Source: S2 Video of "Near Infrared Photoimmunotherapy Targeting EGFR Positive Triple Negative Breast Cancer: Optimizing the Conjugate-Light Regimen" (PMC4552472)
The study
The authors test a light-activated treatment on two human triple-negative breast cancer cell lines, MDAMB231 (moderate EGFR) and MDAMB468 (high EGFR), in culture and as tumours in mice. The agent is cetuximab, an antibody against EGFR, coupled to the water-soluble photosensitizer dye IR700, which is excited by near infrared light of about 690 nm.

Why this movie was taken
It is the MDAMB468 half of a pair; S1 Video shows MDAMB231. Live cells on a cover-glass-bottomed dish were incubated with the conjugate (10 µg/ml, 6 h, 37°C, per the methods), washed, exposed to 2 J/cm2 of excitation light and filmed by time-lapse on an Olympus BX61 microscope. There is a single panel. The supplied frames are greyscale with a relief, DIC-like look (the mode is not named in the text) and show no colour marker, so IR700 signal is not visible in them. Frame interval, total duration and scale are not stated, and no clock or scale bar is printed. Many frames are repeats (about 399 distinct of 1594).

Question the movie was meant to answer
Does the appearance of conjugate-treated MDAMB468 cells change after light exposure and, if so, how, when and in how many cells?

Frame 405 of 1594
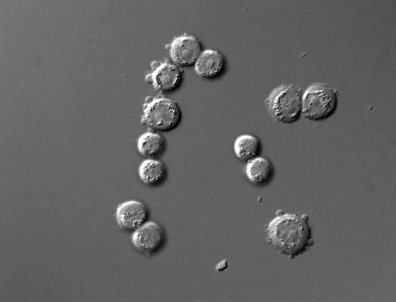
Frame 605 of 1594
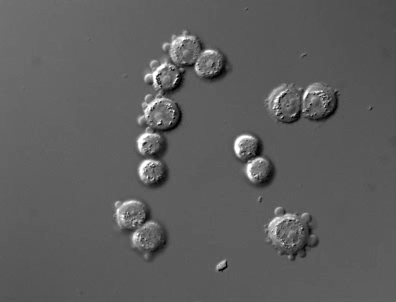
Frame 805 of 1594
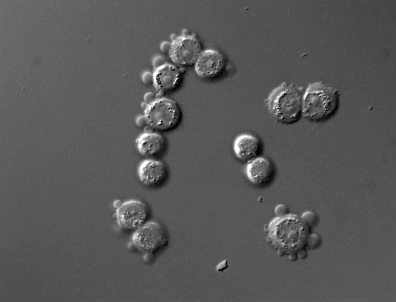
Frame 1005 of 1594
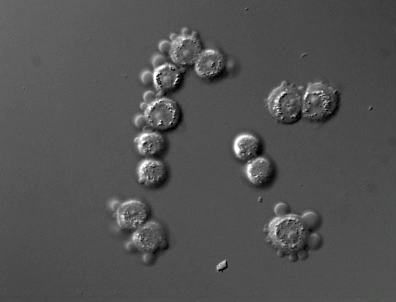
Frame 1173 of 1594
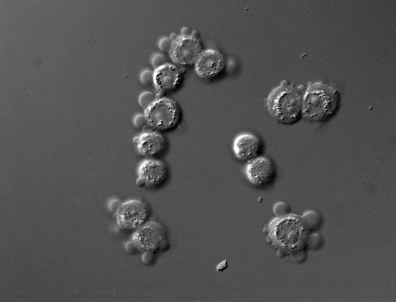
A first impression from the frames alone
Neighbouring blebs become one larger sphere in sudden steps after long stability. On the large chain cell two blebs are separate at frame 1092 and one broad sphere by 1138. On the third cell two large blebs at 1320 are one much broader sphere at 1365. The blebs persist for hundreds of frames and switch within a few exposures, which suggests a threshold event such as peeling of the anchored strip between their necks, with no membrane fusion needed. Fused blebs have been reported in this line after this therapy, but the stepwise timing on at least four cells deserves measurement. One bleb draining into another through the cell body is an alternative.

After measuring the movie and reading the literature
Dying cells' surface bubbles merge in sudden steps
In one movie of breast cancer cells after light-activated antibody treatment, six pairs of surface bubbles on four of 13 cells became one larger bubble within a few exposures after sitting side by side while slowly growing; why they join is not visible.

MDAMB468 cells carrying the cetuximab-dye conjugate swell and bleb after light. Do neighbouring blebs truly become one, suddenly, and does that reveal membrane peeling? The first is yes in this movie; the second cannot be told from it, because membrane, cortex and linkers are invisible in these greyscale frames.

Six pairs joined, on four of 13 cells; three joins are sharp and three less clear. On the third chain cell two blebs stand apart through frame 1357. At 1360 they share one bilobed outline, at 1363 the waist has flattened, and by 1369 there is one round dome. On a ray through the notch the edge appears at 24.5 px and reaches 29-30 px within about three kept frames. The large chain cell does the same between 1102 and 1111; the top cell changes between 1273 and 1276 with no intermediate caught. An unguided detector ranked these among its strongest events, though it also flagged enlargement and defocus. Field-wide jumps do not coincide with the sharp joins. 'Long stability' means persistence with slow growth.

Draining fits the sharp cases poorly, since both lobes are present in the first joined outline or the product lies between its parents. Release of the anchored strip between the feet remains favoured at about 60%. Side-wall fusion is not excluded: a test for a pocket beneath the bridge did not discriminate, because the dark zone there persists once the bleb is clearly single.

In two joins that could be fitted, sphere models give a volume gain of 1.4-2.0 fold with area nearly unchanged. Sham times without a join gave 0.78-1.25, but a focus jump alone gave 1.23-1.68. The gain is therefore only a lead, not a result.

The MDAMB231 movie has a few small blebs and no join seen, so it neither repeats nor controls the effect.

The source text reports swelling, blebs and vesicle rupture, and no passage found describes joining. Fig 1C shows large end-point spheres in another field. A later study already states that MDA-MB468 blebs after this therapy 'locally fused into a single large bleb', and single-bleb growth by adhesion rupture has been modelled. What is left as new is detail: abrupt timing of individual joins, long separate persistence and the bilobed intermediate. Fast 3D imaging of membrane and cortex would decide the mechanism and the volume question.

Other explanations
1. Side-wall contact and membrane fusion: predicts bridge at the side walls with a pocket beneath. Not excluded; the pocket test is uninformative. About 27%.
2. Draining of one bleb into the other through the cell body: predicts one shrinking in place. Both lobes are present in the first joined outline of A and B, and C's product lies between its parents. About 7% for A-C; open for 664-667.
3. Focus change or overlap in projection: no field jump at A-C and the joined outline lasts. About 5% for joining itself, but a serious rival for the volume gain, since refocusing alone gave 1.23-1.68.
4. Recording gap or codec artefact: no coinciding global jump, and A and B show intermediate shapes. About 1%.

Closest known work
Nearest: PMC5732807 (opened), same therapy and same line, 3D quantitative phase microscopy: MDA-MB468 blebs 'expanded rapidly and locally fused into a single large bleb'; blebs 'enlarged, coalesced and then ruptured'; 3T3/Her blebs 'accreted into larger blebs'. Same: the joining. Left as new: join-by-join timing, persistence before the join, the bilobed intermediate; a volume gain remains only a possibility.
PMC5709380 (opened by passages): model of single-bleb growth by successive membrane-cortex rupture, with a critical weakened size. Same: the inferred mechanism. Different: no joining in the passages returned.
PMC5354669 (opened by passages): water influx and swelling after this therapy; no joining in the passages returned.
PMC8293990, PMC3758302, PMC13184561 (opened by passages): no bleb joining in the passages returned.

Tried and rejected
Ridge-position circle fits were unstable, with failures on small blebs; half-maximum fits were used. Event C was dropped from the volume estimate for poor fits. A's upper bleb fitted at 6.6-7.6 px by window; 8 px was tried as a limit. Volume gain as a finding was demoted after the focus-jump control. Absence of a visible pocket, first taken as support for peeling, was withdrawn because the intensity test does not discriminate. Detector hits at 526, 715, 904, 970, 1060 and 1528 were inspected and not counted. Seconds and micrometres were not attempted: no clock or scale. Literature search covered open PubMed Central titles and abstracts only.

